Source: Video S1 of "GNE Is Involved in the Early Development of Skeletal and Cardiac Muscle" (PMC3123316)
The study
GNE catalyses two key steps in sialic acid synthesis. The authors let wild-type (GNE+/+) and GNE knockout (GNE−/−) mouse ES cells differentiate in culture for up to 45 days and compare their morphology and neuronal, cardiac and skeletal muscle markers. Cells are grown as embryoid bodies in hanging drops, treated with 1% DMSO, and plated on gelatin on day 5.

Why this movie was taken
To record live cultures at day 5+12 (12 days after plating) and look for working cardiac muscle cells, which are recognised by beating. Two panels side by side: left, "N - ES" (normal); right, "KO - ES" (GNE knockout). Light microscopy without fluorescent markers; the paper describes an inverted microscope with a digital camera. The different colour tints of the panels are not described as a signal. The last frame is nearly black. Frame interval, playback speed and scale are not stated.

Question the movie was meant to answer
Is there contractile activity in each culture at this stage, and how do the two genotypes compare?

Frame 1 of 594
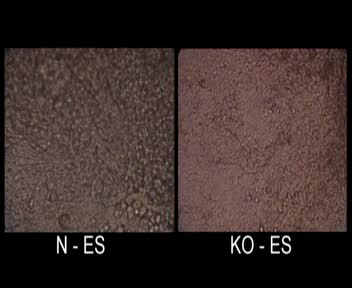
Both cultures are outgrowths of embryoid bodies, 12 days after plating, in which mouse ES cells have had time to form mixed tissue that may include cardiac muscle. In ES cultures generally, DMSO favours mesoderm, and some of its descendants become cardiomyocytes that fire spontaneously. Each action potential raises cytosolic calcium, sarcomeres shorten, and gap junctions spread the excitation so that a patch beats together and tugs on its non-muscle neighbours.

GNE makes the sialic acid precursor ManNAc and phosphorylates it. Sialic acid caps many surface glycoproteins, including adhesion molecules and ion channels, so its loss could alter cardiac differentiation, excitability or coupling. Knockout cells may still salvage some sialic acid from serum, if it is present. The test is whether each genotype contains contracting tissue.

For now, both genotypes have survived as attached, crowded outgrowths. The normal culture is densely packed, thinning into flatter areas, with a cluster of rounded, refractile cells at one edge; the knockout also has a dense granular region beside smoother, probably thinner tissue with scattered round cells. Rounded cells could be dividing, loosely attached or dying. Unlabelled morphology does not identify cardiomyocytes, and one still frame cannot reveal beating in either culture.

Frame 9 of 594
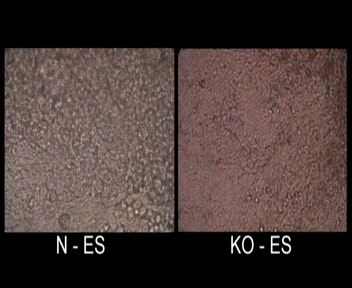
The normal outgrowth beats once, early in this interval. Bright cells in its dense tissue slide toward the middle of that tissue, cells on the opposite side move the other way to meet them, and elongated cells near the thin zone are drawn up toward the same place. The pull peaks at frame 3 and is released by about frame 6. The largest movement is small, about a sixth of the large round cell's width, while that cell and the refractile cluster hardly move.

Opposing movements toward one focus, followed at once by recoil, are what a patch of coupled cardiomyocytes produces: calcium rises, sarcomeres shorten together, passive neighbours are tugged in, and they spring back as calcium is pumped away. A moved dish would carry all cells the same way. One beat does not yet show a rhythm.

The knockout's granular and smooth areas hold still over these few frames, which could simply fall between beats. The sudden brightening of the normal panel is an exposure change and moves no cells.

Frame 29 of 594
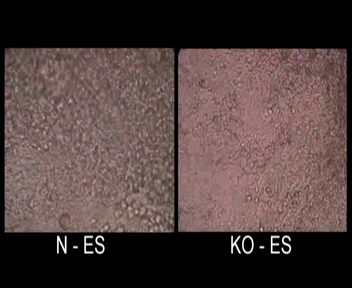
The normal outgrowth rests and then beats again, reaching full contraction as this interval ends. From about frame 7 to 26 its dense tissue keeps its shape; the bright cells then slide back toward the same focus, and the cells near the thin zone are drawn up to it, peaking 26 frames after the last peak. The seam and texture change in the dense tissue is this pull: shortening muscle carries cells past each other and probably tilts them. The large round cell barely moves. The same cells taking the same path twice is good evidence for cardiac muscle with a pacemaker, whose cells depolarize slowly during the rest until they fire.

The knockout makes a much fainter pull around frame 19. Granular cells and the denser tissue on opposite sides of its upper smooth area draw toward each other by about a tenth of a rounded cell's width and relax within a few frames, while the paired rounded cells stay put. This converging movement looks like a weak contraction, but a single one this small needs a repeat. Its stepwise brightening is an exposure change.

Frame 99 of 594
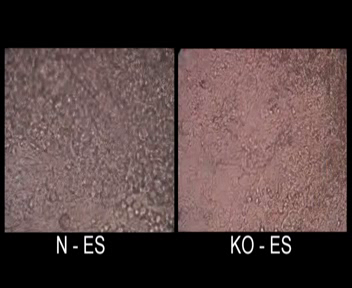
The normal outgrowth beats rhythmically. It relaxes after frame 29, then contracts at about frames 55 and 86, each time drawing the bright dense cells and the cells near the thin zone toward the same focus and letting them return. Peaks are 26 and 31 frames apart, so its pacemaker cells fire at fairly even intervals. Each pull rises in about three frames and fades over about five, as expected when calcium is released quickly and removed more slowly. The seam in the dense tissue comes and goes with this cycle, although its sharpness also varies with compression.

The knockout tissue also beats, but weakly. The faint pull toward its upper smooth area repeats at about frames 43, 69 and 94, every 24 to 26 frames, with the granular cells and the denser tissue on opposite sides approaching each other and returning. So it contains contracting tissue with its own pacemaker. Its largest displacement is about a third of the normal culture's in image distance, and it reaches neither the paired rounded cells nor the far granular tissue. If both panels are at the same magnification, the patch is smaller, weaker or held by stiffer surroundings.

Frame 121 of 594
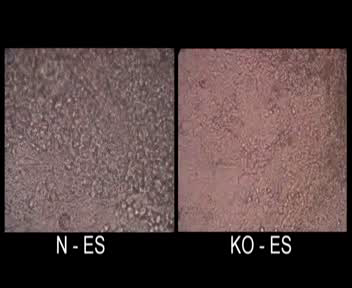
Each culture makes one beat here, and not at the same moment. The normal dense tissue contracts at about frame 111, 25 frames after its last beat: the bright cells slide toward the focus, the cells bordering the thin zone move up to meet them, and all are back by about frame 118. The large round cell and the refractile cluster stay almost in place, which marks them as passive cells beyond the reach of the pull.

The knockout contracts at about frame 119, also 25 frames after its last beat, and has nearly relaxed by the end. The granular cells beneath its upper smooth area move toward it while the denser tissue beyond moves back to meet them. The oval cell outline shifts only slightly, so most of its fading and sharpening is compression rather than shortening.

Because the two beats are out of step, neither is a change shared by the two panels. Each dish is following its own pacemaker at a similar pace, so loss of GNE has not abolished excitation or contraction; the visible difference is in the size of the pull.

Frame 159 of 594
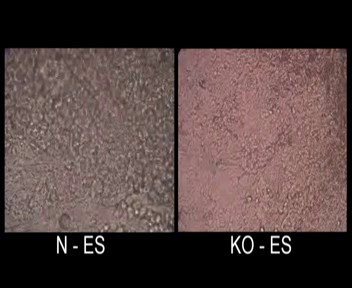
The normal outgrowth beats once, at about frame 138, and pulls on its surroundings. The fine parallel strands beside the dense tissue are dragged sideways toward the contraction focus by about half as much as the most mobile bright cells, then recoil. They are probably elongated cells or matrix loaded by the muscle next to them. The large round cell, farther off, scarcely moves, so the force is spread out and absorbed by attached tissue with distance.

The knockout shows no pull in this interval, although its earlier spacing predicts one near frame 143. Its granular cells, rounded cells and thin process stay where they were. Its pacemaker may have failed to fire, or the impulse may have failed to spread into the muscle; sialic acid on channels or adhesion molecules could affect either, but nothing here tests that. The expected time falls just after an image refresh, so compression could also have erased so small a movement. The normal culture keeps its rhythm throughout, with 27 frames since its last beat.

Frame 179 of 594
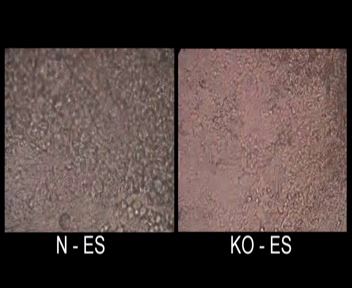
Both outgrowths beat once, within a few frames of each other. The normal dense tissue contracts at about frame 164, 26 frames after its last beat, dragging the fine strands beside it toward the focus and then releasing them; their change of clarity is a separate compression effect. The large round cell and refractile cluster stay close to their places.

The knockout's weak pull returns at about frame 166. The granular cells and the denser tissue again approach the upper smooth area from opposite sides, while the paired rounded cells remain anchored. This is 47 frames after its previous visible beat, almost exactly two of its usual intervals. That spacing suits a pacemaker that kept time while one contraction was blocked, too weak to see or hidden by compression, and fits less well with a pacemaker that stopped and restarted at random.

The two beats nearly coincide by chance, because the dishes share no cells and their earlier beats were out of step. Rates per second cannot be given without the frame interval, but in frames the two rhythms are similar.

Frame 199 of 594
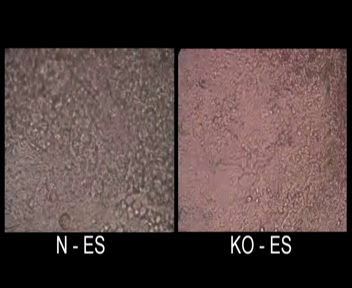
Both outgrowths contract again, peaking together at about frame 190. In the normal culture the bright cells in the dense tissue and the cells near the thin zone converge, then recoil, 26 frames after the last beat; the large round cell and refractile cluster hardly follow. In the knockout the granular cells below and beside the upper smooth area draw toward it, with the denser tissue moving the opposite way, 24 frames after its last beat. The coincidence reflects two slightly different rhythms drifting past each other, not a link between the dishes.

The knockout's dark branched spot and the thin process running from it barely move during the beat. The branched spot may be a flattened cell with processes, but its shape alone cannot identify it as neuronal, muscle or stromal. Its stillness shows how local the knockout's force is: cells near the focus move by about a tenth of a rounded cell's width, while cells one field region away feel almost nothing. In the normal culture the pull spreads across most of the visible tissue.

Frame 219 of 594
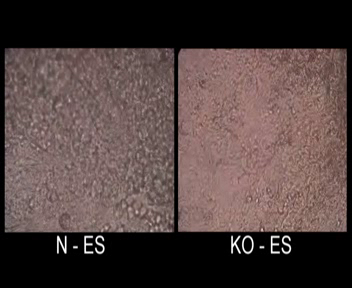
Both outgrowths beat again, now out of step. The knockout contracts first, at about frame 213, 23 frames after its last beat: the granular cells below the upper smooth area move toward it and the denser tissue beyond it moves back to meet them, then both recoil. The bright rounded cells beside the smooth area lie close to the focus and so hardly move, and the paired rounded cells lie too far away.

The normal dense tissue contracts at about frame 216, 26 frames after its last beat, and is nearly relaxed by the end, with its large round cell and refractile cluster almost unmoved.

The knockout's cycle is running slightly ahead of the normal one, so its weaker pull is not explained by slower pacing. Force and rhythm are set separately in such tissue: pacemaker currents set when a beat starts, while the number of coupled muscle cells, their sarcomere order and their calcium release set how strongly it pulls. The thin line that appears in the knockout's upper smooth area stays put afterward and is probably an existing edge or fold that is better resolved.

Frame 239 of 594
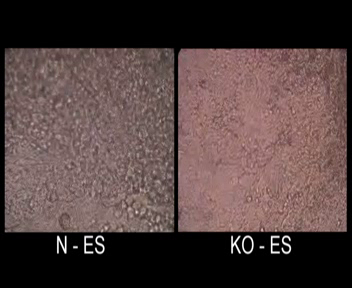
The knockout beats in this interval, and the normal outgrowth is just starting its next beat as it ends. In the knockout, the granular cells and the denser tissue draw toward the upper smooth area from opposite sides, peaking at about frames 237 to 238, 24 frames after the last beat, and are still partly pulled in at the last view. The paired rounded cells and thin process regain detail in their original positions because they lie outside the pull.

The normal dense tissue rests until the last three frames, then its bright cells begin to slide toward the contraction focus. The altered pattern there, with the dark seam and its bright neighbour gone, comes from this early shortening together with a change in image detail. The large round cell and refractile cluster stay in place.

Both cultures therefore contract, and the clearest difference is how far each patch displaces its neighbours. That might reflect fewer or less mature cardiomyocytes without GNE, poorer coupling or simply a smaller patch in the chosen field.

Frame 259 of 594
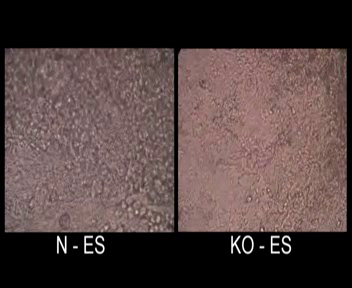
The normal outgrowth completes a beat and then rests. Its bright cells are already moving as the interval begins, reach full displacement at about frame 241, 25 frames after the last peak, and are back by about frame 245. They keep that resting arrangement to the end, while the large round cell and refractile cluster stay almost still throughout. A quick pull, a slightly slower return and a long hold follow the course of calcium in cardiac muscle: rapid release, reuptake and then diastole, when pacemaker cells drift toward their next threshold.

The knockout finishes relaxing within the first few frames, and its granular cells return to their places around the upper smooth area. It makes no further pull before the interval ends, when its usual spacing would bring the next one due at any moment. The sharpening of both panels at one step is an image refresh and is separate from these movements.

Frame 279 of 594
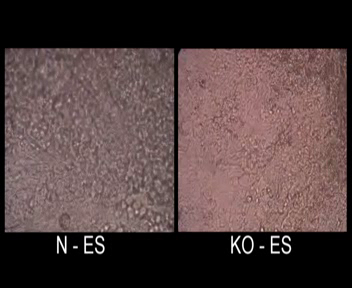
The normal outgrowth beats once, at about frame 266, 25 frames after its last beat. Its bright cells slide toward the middle of the dense tissue, the curved bright cell and its small neighbour move with them, and the cells bordering the thin zone are drawn up from the other direction. All return by about frame 271 and then hold. The rhythm is now steady enough to make regular pacemaker firing the clear explanation.

The knockout stays still. A beat was due near frame 261, but its granular cells, denser tissue and paired rounded cells hold their places for the whole interval. This is the second expected beat it has not shown. The pacemaker may have missed a cycle, the impulse may not have reached the muscle, or the pull may have been too small to survive compression: as before, the expected time falls close to an image refresh. Without recordings of voltage or calcium, a skipped contraction cannot be told from a hidden one. The joint sharpening of the panels is imaging, not muscle force.

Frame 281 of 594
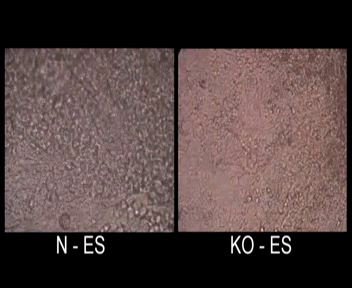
The knockout contracts in these two frame steps, while the normal outgrowth is between beats. In the knockout, granular cells at the side of the upper smooth area and below it move toward it and the denser tissue moves the opposite way, reaching full displacement at frame 281. The paired rounded cells scarcely shift. An image refresh falls on the same step and alters the fine pattern of the granular islands, so the change in texture alone would prove nothing; the evidence is that tissue on opposite sides moves toward the same focus as in earlier beats.

The pull comes 44 frames after the knockout's last visible beat, about two of its usual intervals, as if its timing had continued through one missing contraction. The normal bright cells, large round cell and refractile cluster stay at rest, 15 frames after their last peak, and their dense tissue only becomes crisper. The independent timing again shows that each dish follows its own pacemaker.

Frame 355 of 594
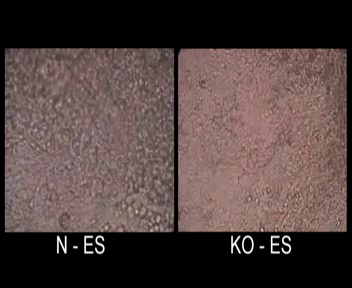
Both outgrowths beat three times here. The normal dense tissue contracts at about frames 291, 319 and 346, at intervals of 25 to 28 frames. In each beat the small bright cell, the curved bright cell and the bright group slide one way while cells across the focus move back toward them and cells lining the thin zone are drawn up. They return to the same resting places, so the tissue is stretching elastically and not rearranging.

The knockout relaxes after frame 281, then pulls at about frames 304, 326 and 351, each 22 to 25 frames after the one before. Granular cells below the upper smooth area and denser tissue beyond it approach each other and part again, while the paired rounded cells and dark branched spot stay anchored. The beat at 304 looks weaker than the others, perhaps because the tissue generated less force or compression removed part of the movement. The finer pattern in the upper dense tissue is mainly a change in image detail.

The contrast holds: similar rhythms, with a smaller and more local pull in the knockout.

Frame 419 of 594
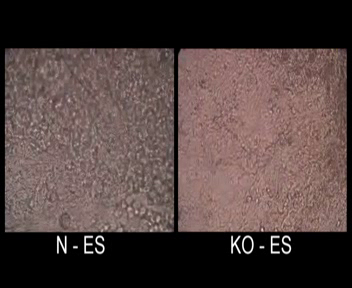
Both outgrowths keep beating. The normal dense tissue contracts at about frames 372 and 397, each time carrying the curved bright cell and its small neighbour together toward the focus and drawing the cells that line the thin zone up to meet them. Because this pair moves as a unit, its own spacing changes little; movement is clear only against anchored cells such as the large round cell. The amplitude is the same as in the first beats, so the muscle is not tiring or losing its attachment over the movie.

The knockout pulls at about frames 375 and 401, 24 and 26 frames after the beat before each. The granular cells below the upper smooth area and the denser tissue beyond it converge and recoil as before, leaving the paired rounded cells in place. Its pull is no larger than at the start, so its weakness is a stable property of this patch over the recording.

The loss of a distinct edge in the knockout's upper dense tissue is a change in image detail and is not part of the beat.

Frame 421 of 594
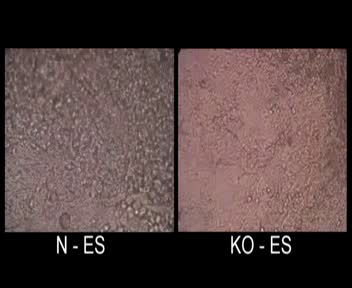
Both outgrowths are between beats over these two frame steps. The normal tissue last contracted 24 frames ago and has settled back into its resting arrangement, with its bright cells, large round cell and refractile cluster all in place. The knockout last pulled 20 frames ago, and its granular cells and denser tissue are also at rest around the upper smooth area. In resting cardiac tissue, calcium is low, sarcomeres are relaxed and pacemaker cells are drifting toward their next discharge.

The abrupt loss of fine texture in the knockout's smooth area, and the fading of the far part of its thin process, happen in one step with a change of grain in the normal culture. Nothing shifts toward either contraction focus, so this is an image refresh. The process has not retracted.

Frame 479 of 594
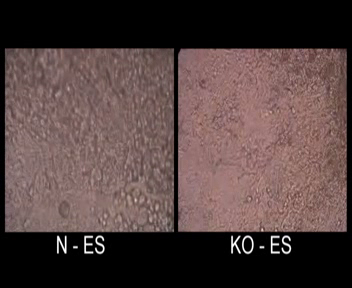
The normal outgrowth beats at about frames 425, 451 and 476, and during the last of these the whole field is also moved. In the first two beats the bright dense cells and the cells near the thin zone converge on the usual focus and recoil. From about frame 474 every cell, including the large round cell and refractile cluster that stay nearly still in a beat, begins to shift the same way, soon by about one diameter of the large round cell. That distance is several times larger than any contraction and has no focus, so the dish or stage was moved. The beat at 476 still shows within it, because the dense cells keep sliding sideways relative to the anchored ones. The drawn-out look of the cells is motion blur.

The knockout pulls weakly at about frames 448 and 471. No pull is seen near frame 425, when one was due, so a third expected beat is missing or hidden; the 47-frame gap is again about two intervals. Its field is not displaced when the normal one moves, as expected for a separate recording.

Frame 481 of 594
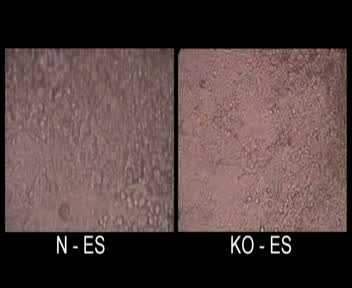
The normal culture is being carried back by the dish or stage, with no new beat visible over these two steps. The large round cell, the refractile cluster and the dense cells all move the same way by nearly equal amounts, mostly in the second step, and tissue far from the contraction focus moves as much as tissue beside it. Relaxing muscle would instead let nearby cells travel farthest, and in opposite directions on the two sides of the focus, as in this culture's earlier beats. The displacement is also still several times larger than any beat. The beat that peaked at about frame 476 should be relaxing now, but blur hides so small a movement.

The knockout's granular islands and paired rounded cells regain detail in place. Its last weak pull was about 10 frames ago, so it is resting between beats.

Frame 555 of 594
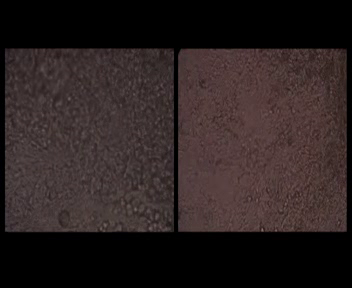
The normal outgrowth keeps beating once the field stops moving. The whole-field shift ends by about frame 485, leaving every cell slightly displaced from where it began; a moved dish can stop anywhere, whereas tissue recoiling from a twitch returns to its starting place, as this tissue does after each beat. The dense tissue then contracts at about frames 502, 529 and 554, with the bright cells and the cells near the thin zone converging on the same focus as before, and it is still contracted at the end. Its interval, 25 to 27 frames, is unchanged, so the disturbance did not reset or stop the pacemaker in any visible way.

The knockout pulls at about frames 494, 518 and 543, 23 to 25 frames apart. Granular cells and denser tissue again approach its upper smooth area from opposite sides, by about a third of the normal displacement, and the paired rounded cells stay anchored. The movie begins to fade late in this interval, but both rhythms remain measurable.

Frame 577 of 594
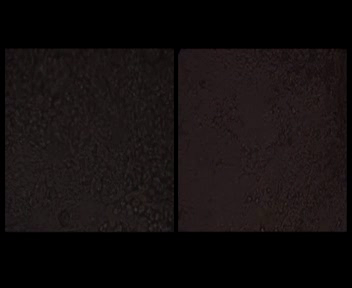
The normal outgrowth relaxes and rests as the movie fades. It is at full contraction when the interval opens; the bright dense cells slide away from the focus over the next few frames and hold their resting arrangement until the end, 23 frames after the peak, just before another beat would be due. The large round cell and refractile cluster keep their places throughout, so the return is local relaxation of muscle and not another movement of the dish.

The knockout shows no pull, although one was due near frame 566. Its granular cells, paired rounded cells and thin process stay in place. Earlier gaps of two intervals suggest that its patch may sometimes fail to contract, but the fading image has lost fine detail, and a movement of about a tenth of a rounded cell's width could now go unseen. This gap therefore adds little to the comparison. The loss of brightness is the edit of the movie and says nothing about the cells.

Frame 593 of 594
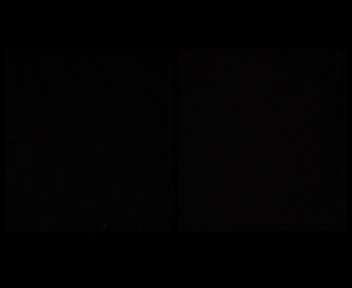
The normal outgrowth makes one last visible beat, at about frame 580, before the image goes black. Its bright dense cells slide toward the contraction focus and the cells near the thin zone are drawn up to meet them, 26 frames after the previous beat, and they recoil as the picture fades. In the knockout no pull can be made out before its cells are lost to view; one due near frame 590 could not have been seen. The disappearance of both tissues is the fade, not detachment or death.

Across the movie the normal culture contracts 23 times, on average every 26 frames, without a missed beat. The knockout contracts visibly 20 times, usually every 24 frames, with occasional gaps of about two intervals and with about a third of the displacement. Loss of GNE has therefore not prevented working cardiac tissue or pacing at this stage. Whether it weakens contraction cannot be settled from one field each; that needs many outgrowths, with cardiac markers and calcium or voltage recordings.

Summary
In ES-derived outgrowths generally, cardiomyocytes beat when action potentials raise cytosolic calcium, sarcomeres shorten, and gap junctions spread the excitation so that a patch pulls its neighbours and lets them recoil. GNE could affect this through sialic acid on adhesion molecules and ion channels, but the movie does not show those molecules.

At day 5+12 both genotypes contain contracting tissue. In the normal culture, dense tissue on opposite sides of one focus draws together and recoils 23 times, from frame 3 to frame 580, about every 26 frames (range 25 to 31). The most mobile cells travel about a sixth of the large round cell's width, and most of the visible tissue is tugged. The knockout also beats, about every 24 frames, but cells move only about a third as far, around its upper smooth area; three gaps of 44 to 47 frames (119–166, 237–281, 401–448) lack an expected beat. Between about frames 474 and 485 the whole normal field was shifted and partly returned, uniformly, so the dish or stage moved; beats continued at 502, 529, 554 and 580. Both fields faded to black by frame 593. Real rates are unknown because the frame interval is not stated.

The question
Yes, there is contractile activity in both cultures. The normal culture beats strongly and regularly, for example at 29, 55, 111, 241, 372 and 502. The knockout beats weakly, for example at 43, 119, 281, 351 and 494, at a similar rhythm in frames. Each pull converges on a fixed focus and recoils, and the two dishes keep different time, which an exposure change, image refresh or moved dish would not produce. The knockout's movement is so small that it is easily missed by eye. The visible difference is in the size and reach of contraction, with possible missed beats in the knockout, and not in whether cardiac tissue formed. One field per genotype, with magnification not stated, cannot show that GNE loss causes the difference. The legend of the companion movie reports much slower knockout contractions at day 5+30; no such slowing is present here, apart from the gaps.

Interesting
1. The knockout pulls less far and over a smaller area at a similar rhythm, so force and pacing seem to be affected differently. It may have fewer or less mature cardiomyocytes, weaker calcium release or stiffer surroundings. GNE-deficient ES cells elsewhere expressed three- to fourfold less of the cardiac gene Nkx2-5 (PMC3821630). Confidence in the difference within these fields is high; confidence in a genotype cause is low. Displacement mapping of many outgrowths at known magnification, with troponin staining and calcium imaging, would test it.

2. The knockout's three long gaps are about two intervals each, as if pacing continued while one contraction failed. Failed spread from pacemaker to muscle could do this. However, each expected beat fell near an image refresh, so compression may have hidden it; confidence is low. Uncompressed video with voltage imaging would decide.

3. Knockout cells attach, crowd and contract despite lacking GNE. Serum supplies sialic acid that such cells can use, and it restored their embryoid bodies in another study (PMC3821630). Rescue here is a guess. Sialic acid-binding lectins, sialic acid-depleted medium and ManNAc supplementation would test it.

